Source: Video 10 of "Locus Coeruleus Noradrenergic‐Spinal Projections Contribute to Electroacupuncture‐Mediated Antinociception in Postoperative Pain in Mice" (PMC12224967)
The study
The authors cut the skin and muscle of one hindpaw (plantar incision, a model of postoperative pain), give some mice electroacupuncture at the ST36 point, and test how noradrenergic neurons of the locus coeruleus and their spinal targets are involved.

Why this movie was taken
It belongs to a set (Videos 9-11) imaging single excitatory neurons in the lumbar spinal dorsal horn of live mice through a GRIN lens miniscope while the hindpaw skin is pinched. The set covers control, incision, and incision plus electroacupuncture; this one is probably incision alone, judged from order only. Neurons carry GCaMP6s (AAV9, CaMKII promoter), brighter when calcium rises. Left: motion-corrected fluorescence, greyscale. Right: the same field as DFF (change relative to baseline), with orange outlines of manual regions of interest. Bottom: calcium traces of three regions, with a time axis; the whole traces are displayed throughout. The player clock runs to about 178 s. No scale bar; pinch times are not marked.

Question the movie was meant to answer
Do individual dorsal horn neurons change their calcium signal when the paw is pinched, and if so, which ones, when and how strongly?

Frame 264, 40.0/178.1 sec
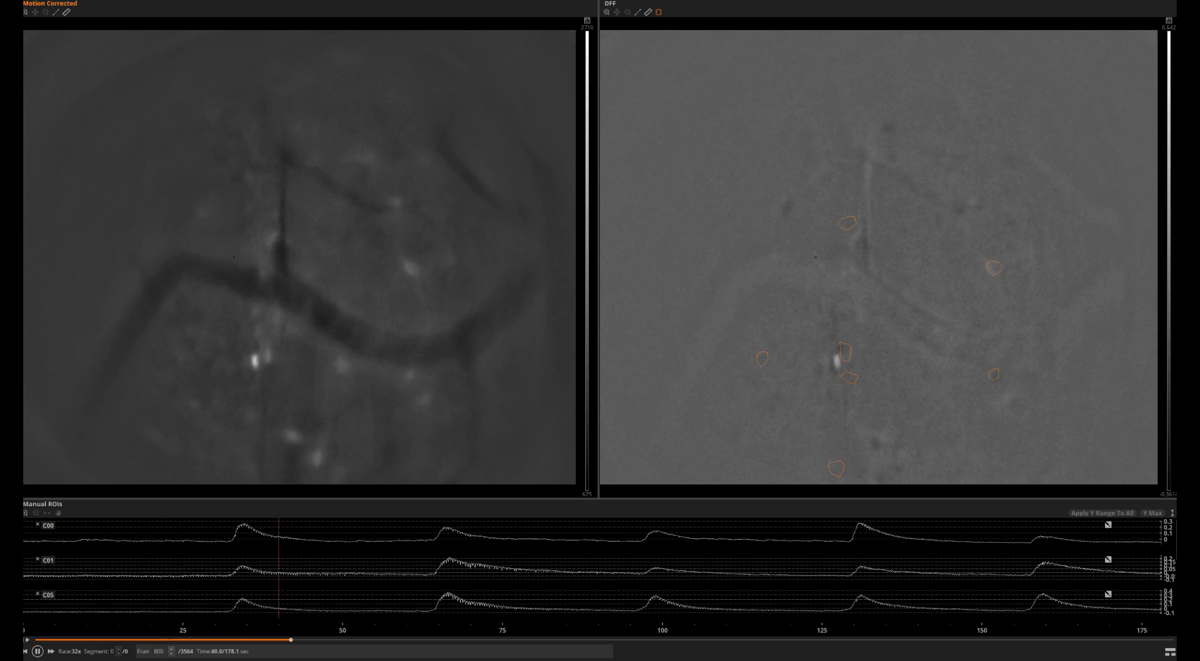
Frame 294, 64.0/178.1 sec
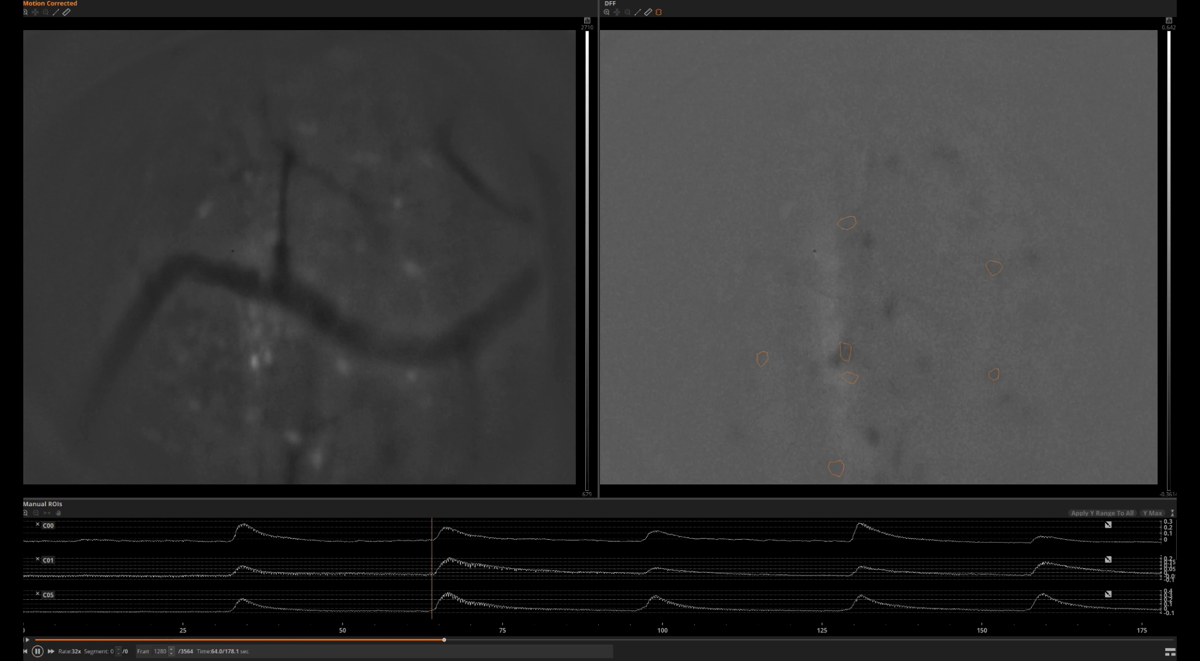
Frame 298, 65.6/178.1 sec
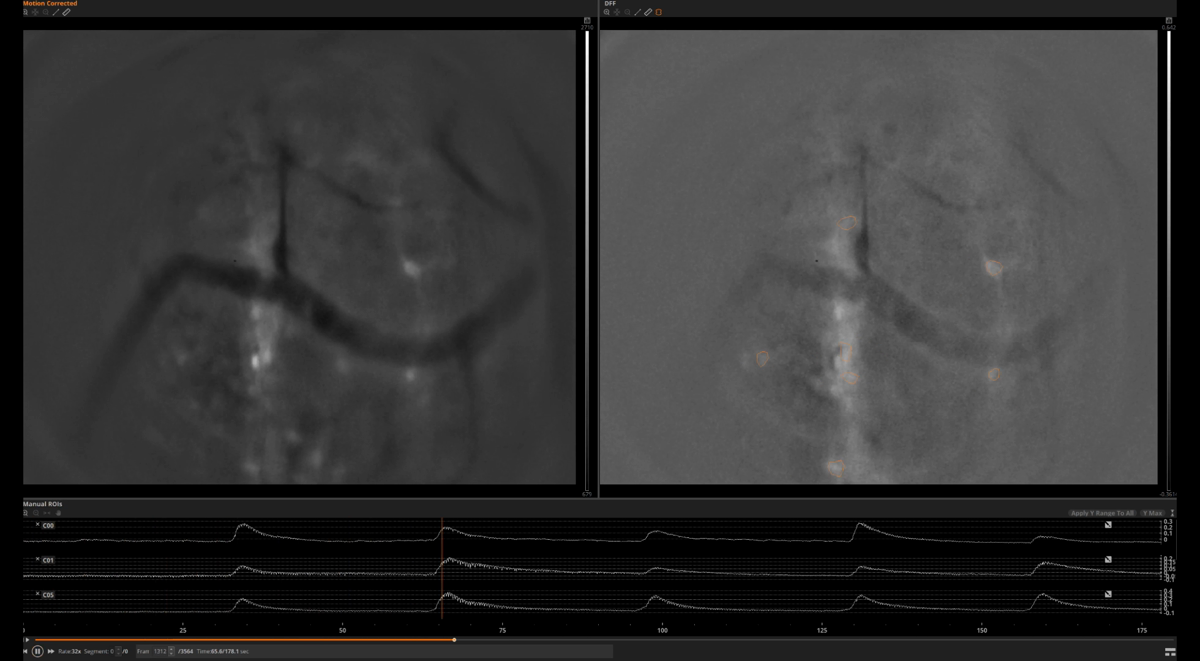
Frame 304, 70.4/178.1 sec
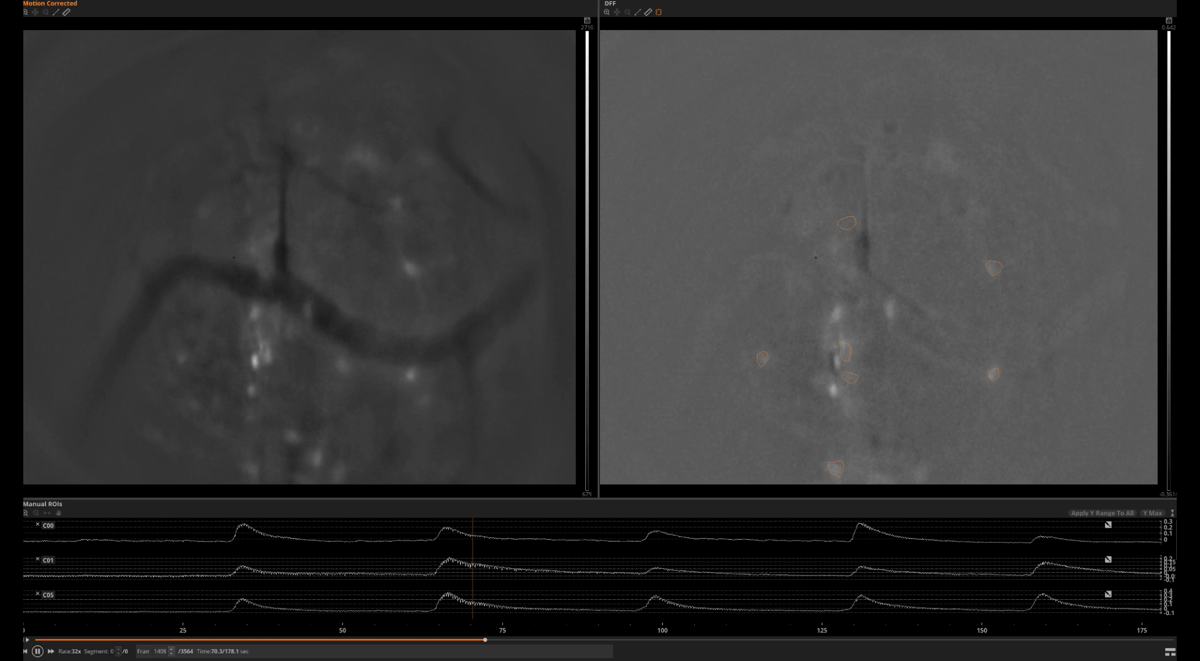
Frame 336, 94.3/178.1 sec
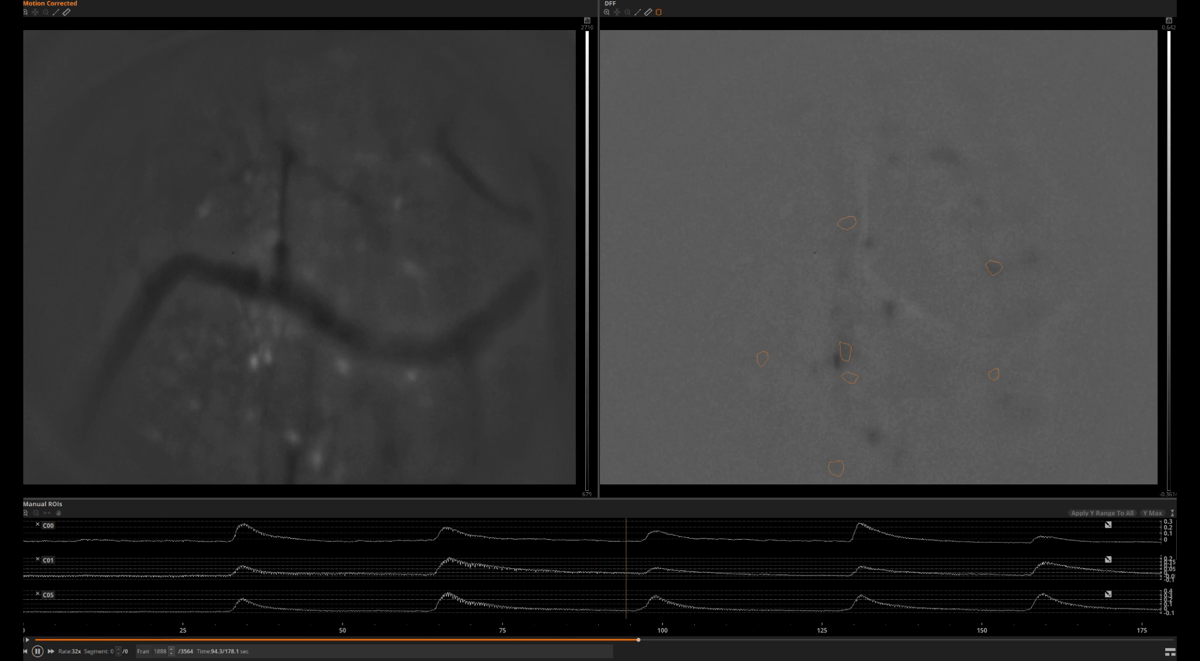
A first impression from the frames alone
Cells that dominate the other four responses seem to be left out of the second, even while tissue around them glows. Seen: in the second response the band, isolated cell, edge cell and lower paired region brighten. The formerly slow soma stays a dark streak, and the lower cells and beaded dendrite that are bright in responses 1, 3, 4 and 5 do not light up. The upper arc of cells shows only a faint patch. Out-of-focus haze should lift every cell's apparent signal, so a dark cell inside bright haze was probably not firing, or was being inhibited. Inference: this suggests two partly exclusive ensembles, from separate skin inputs or from mutual inhibition, rather than one population scaled up or down. Background filtering and the whole-recording baseline also darken these cells, so suppression is not shown.

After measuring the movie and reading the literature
One paw pinch lights a different spinal strip
In one anaesthetised mouse, the second of five paw responses lit a different strip of spinal cord while 7 of 12 otherwise reliable cells responded at less than half strength and 2 of them not at all, perhaps because a different spot of skin was pinched.

A pinch reaches the dorsal horn through fibres arranged as a map of the skin. The first reader saw that the second of five responses seemed to leave out cells that dominate the others, and proposed two partly exclusive ensembles.

The decisive test, knowing where each pinch was applied, cannot be run: sites are unmarked and Methods say only 'cutaneous receptive field'. What follows separates what is seen from that untested cause.

Seen: the second response is the outlier. I chose 30 spots from the baseline image alone. Twelve respond in all four other responses; in the second, two of the twelve are silent, seven (including those two) fall below half strength and five do not. No other response leaves any such cell wholly silent. A narrow long strip brightens that is weak in the others, although only one of the 30 blind spots belongs mainly to the second response; other strip cells were picked by eye. My first, hand-picked comparison exaggerated the contrast.

Two details were wrong. The slow soma brightens, to about half its usual amount; its dark look in DFF precedes the response. The upper arc is reduced, not missing.

Does it recur? The strip does. In Video 9, before incision and apparently the same field, one response of six resembles it (residual map correlation 0.67 against 0.04-0.17), and the unfiltered glow shifts from x = 265 to 320-361, so filtering did not create it. In Video 11 the strip also moves between responses. The exclusion does not clearly recur: of three left-out cells, only one is silent when the strip lights in Video 9, and two rise. Outside the strip the match is modest, 0.45 against 0.38 for the next response.

The most economical explanation is a different pinch location driving a neighbouring strip of the map, about 70% likely. It agrees with published work in which moving the skin stimulus shifts active neurons mediolaterally in overlapping elongated strips (PMC9440908), and in which pinching different points recruits partly different, partly shared cells (PMC4123881). Different pinch strength remains possible. Inhibition is not shown: one of 30 spots falls below baseline, as in another response.

The source paper pools cells into peaks and areas and does not report the switch. One practical point remains: a single cell, lower cell 1, goes from about 1 to 39 grey levels between responses, so amplitude comparisons benefit from marked pinch sites. These movies cannot say whether the published comparison was affected.

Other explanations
1. Active lateral inhibition as a necessary ingredient: about 10%. The needed tests (inhibitory block, or cells with resting activity) cannot be run here. Against: only 1 of 30 blind spots drops below -4 in R2, the same as in R4, and two of three left-out cells rise when the strip is active in Video 9. Low resting calcium could hide inhibition. A non-negative source model fits R2 but is too flexible to count.

2. Same site, with a different pinch strength or trial-to-trial excitability: about 15%. For: most cells are weakened, not absent. Against: strength alone does not predict a new strip.

3. Filter halo, haze or DFF baseline as the whole cause: about 5%. Local-ring subtraction and pre-event levels leave lower cell 1 and the right cell flat; Video 9 shows the shift unfiltered. It does explain the darkness of the slow soma. Halo may contribute to weak losses near the strip.

4. Focus or tissue shift: under 5%. Somata stay in place at frames 296-303 by eye, but no valid registration value was obtained. Lower cell 1 drifts by -2 to -6 in placebo windows, so a small R2 rise could be masked.

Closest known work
Nearest: PMC9440908 (opened), ex vivo two-photon imaging. Proximal skin activates lateral and distal skin medial dorsal horn neurons in partially overlapping rostrocaudal ellipses. Same principle; differs in preparation, low-threshold filament and known sites.

PMC4123881 (opened): in vivo pinch at three abdominal points; 46.4% of P1-responsive cells responded to P1 only, others were shared; afferent fields under 50 um wide and about 1.5 mm long. Differs: abdomen, known sites.

PMC4853475 (opened): miniscope, CaMKII-GCaMP6f; distinct stimuli recruit overlapping ensembles. Differs: stimulus type, tail.

Kato et al. 2011 (inhibitory receptive fields wider than excitatory) is known only through citation in PMC4123881; not found by search.

Left as new: only that such a switch occurs between nominally repeated hindpaw pinches in this dataset, before and after incision in what appears to be one field.

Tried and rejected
- Two exclusive ensembles: rejected as worded; with blind spots 2 of 12 are wholly left out, 5 of 12 shared, 1 of 30 mainly R2.
- Hand-picked cell correlations overstate the contrast; blind spots give 0.45-0.69.
- Same cells left out in Video 9: 1 of 3.
- Cell-level match to Video 9 is not specific: R2 correlates 0.66 with its response 1 and 0.67 with its response 4.
- Specificity of the map match: V10 R1 residuals also match Video 9 responses 2 and 5 (0.49, 0.52), so moderate matches are not unique to R2.
- Slow soma silent, upper arc absent, and 267,148 left out: rejected or weak (267,148 also fails in R1).
- Phase-correlation registration: exact zeros, then a crash; uninformative.
- Halo deconvolution: no output; rerun too flexible.

